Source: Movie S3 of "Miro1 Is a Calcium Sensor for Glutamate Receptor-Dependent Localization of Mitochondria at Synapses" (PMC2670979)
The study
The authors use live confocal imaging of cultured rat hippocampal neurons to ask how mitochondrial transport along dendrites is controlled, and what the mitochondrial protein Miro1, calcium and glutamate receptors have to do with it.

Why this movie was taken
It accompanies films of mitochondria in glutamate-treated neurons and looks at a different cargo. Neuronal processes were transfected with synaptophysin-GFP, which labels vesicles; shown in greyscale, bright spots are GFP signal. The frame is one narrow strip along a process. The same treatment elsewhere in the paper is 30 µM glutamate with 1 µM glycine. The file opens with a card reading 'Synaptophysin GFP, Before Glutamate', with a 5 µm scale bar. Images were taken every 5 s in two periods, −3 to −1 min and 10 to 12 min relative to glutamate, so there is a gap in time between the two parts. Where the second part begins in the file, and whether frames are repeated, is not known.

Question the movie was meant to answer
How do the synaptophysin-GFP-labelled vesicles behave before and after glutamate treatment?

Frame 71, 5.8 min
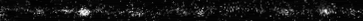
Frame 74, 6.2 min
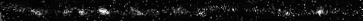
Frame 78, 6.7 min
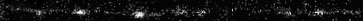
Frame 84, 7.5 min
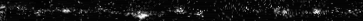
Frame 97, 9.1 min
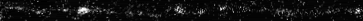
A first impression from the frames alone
The visiting vesicle group seems to take the resident pool with it when it leaves. Seen: a weak pool sits here through most of the baseline (labels 0.8 to 4.2) and again early in glutamate (5.8 to 6.3). The bright travelling group then lands on it (6.7) and stays until 9.0. When the group leaves (9.1), the site is almost empty and stays so to 12.0, fainter than before the visit. The close-up shows the same: clear signal at 5.9, almost none from 9.1 on. At baseline, by contrast, the pool that held passing cargo at 4.2 returned to its former level when the cargo left. Inference: the resident vesicles merged with the mobile group and were exported together, so a held pool may be lost to a passing group. This could be a glutamate effect on tethering (calcium-dependent synapsin phosphorylation is known to loosen vesicle clusters), or ordinary sharing of vesicles between boutons. It is not simple delivery and not general motor failure. The notes describe the arrival and departure but not that the site ended below its starting level.

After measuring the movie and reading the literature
Vesicle cluster vanishes when visiting group leaves
In one nerve-cell process after glutamate, a bright group of vesicles parked on a dim cluster for about 95 seconds and the cluster was gone when the group left; this happened in 1 of 5 such departures in the film, and whether the group carried the cluster away is not shown.

The test that matters most came out mostly against the reader's inference. If the visiting vesicle group took the whole resident pool with it, the destination should gain about as much as the site lost. The site lost 12,097 units; the destination gained 8680 [7519-10,043] over the next six frames, close to the 7817 of the group when it arrived. Only the first frame after departure (11,299) fits the combined load. Vesicle identity cannot be tested in one colour.

The observation itself holds. Vesicles on this process sit in about eight dim pools while brighter groups hop between them. In glutamate a group stops at x=83 and x=104 px, then lands on a dim pool at x=139 (about 63 µm), stays about 95 s, and returns towards x=66 and 82 in one 5 s frame. The site reads 4323±469 before, about 13,000 during and 1235 after, near bare axon, for the remaining 2 min. The profile is flat there except for a fixed side stub. Pools at x=38, 180 and 200 also dim and the whole strip falls, so some focus change is likely, but none of these drops by 90%.

During the visit the signals add: resident plus incoming is 10,905 and the visit reads 11,730. The pool was therefore still present under the visitor and missing once it left. The simultaneous loss is measured; joint export, whole or in part, is inferred, and scattering, focus, or a pre-arrival 'pool' that was itself resting cargo (only 6-7 frames before arrival, after an imaging gap) remain open.

Across the film, 1 of 5 departures from a site with a dim pool emptied it. At baseline 0 of 3 did: this same site (10,740 to 4414, later 5400-6300), x=198 (one frame of follow-up) and x=285. In glutamate it was 1 of 2: when the same group left x=83, a signal of 5090±610 stayed there, like the baseline pool, and faded only later. Another glutamate pool, x=320, emptied over several frames without a visit. These counts cannot support a glutamate effect, and there is no late untreated control.

The paper counts moving vesicles and finds no effect of glutamate; Fig S7 and Figs 3 and 4 show nothing on pool loss. Packets that take up vesicles from boutons are known (PMC2908741), as are puncta that vanish while a neighbour gains (PMC3512030). What is new is one unusually complete emptying, timed to a departure. Photoconverting the resident pool before a visit would settle it.

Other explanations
1. Resident scattered or left view at the same moment, not within the group (about 20%). For: destination gain equals the group alone; x=50-160 total falls 21,249 to 19,445 then 17,016. Against: neighbouring axon does not brighten; f97 mass.
2. The 'resident' of f71-76 was mobile cargo resting at a capture site (about 25%). For: only 6-7 frames; the gap; x=253 fills from about 1500 to 8400 and empties to about 1200. Against: a pool stands at this site through baseline.
3. Focus change or bleaching exaggerates the loss (about 15%). For: x=38, 180 and 200 dim around f97, whole strip falls, which could also explain the missing mass at the destination. Against: over 90% one-frame fall here to axon level; x=285 and the stub largely kept; y-position stable.
4. Glutamate loosens tethering (a cause, compatible with the main explanation; not shown). For: 0 of 3 baseline and 1 of 2 glutamate departures empty the site; x=320, which had received cargo at f52, also emptied after f84 (6719 to 1421), but over several frames and not as a visit. Against: x=83 in glutamate kept its pool when the same group left; x=200 and 285 persist; the paper finds no change in moving fraction.

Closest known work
Nearest: PMC2908741 (Staras 2010, opened). Photoswitched synaptophysin in hippocampal neurons: label leaves boutons in mobile packets, and transiting packets can acquire vesicles from synapses; merging and shedding in slices. Same: packets exchange with resident pools. Differs: about 4% of pool per min, no complete one-step emptying on departure. Left as new: one unlabelled-origin example of complete emptying at the moment of a departure.
PMC3512030 (opened): syn-GFP puncta in GABAergic axons vanish and reappear, with gain at a neighbouring site. Same: whole-site disappearance. Differs: no visiting packet in passages read.
PMC4049477 (opened): whole synaptophysin-GFP sites gained and lost over 1-2.5 h. Differs: time scale, no visitor.
PMC7578807 (opened): VAMP2 clusters merge and split; recycling vesicles mostly move past clusters. Differs: no emptying.
PMC3103415 (opened): transport vesicles share pause sites. Differs: no loss.

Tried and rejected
Glutamate-specific sweeping: narrowed after x=83 in glutamate kept its pool. Whole export in the group: not supported by destination gain over f97-102. Pool displaced sideways or vertically: no. Saturation: few pixels. Repeated frames: none outside title cards. x=253 as a case of pool loss: it began near empty and returned there. x=320 as a second case: lost over several frames, not a visit. Literature search for glutamate/NMDA dispersal of synaptophysin pools gave no direct match. Cannot be run: vesicle identity (one colour), untreated late control, second process. Not done: computed match to Fig S7.

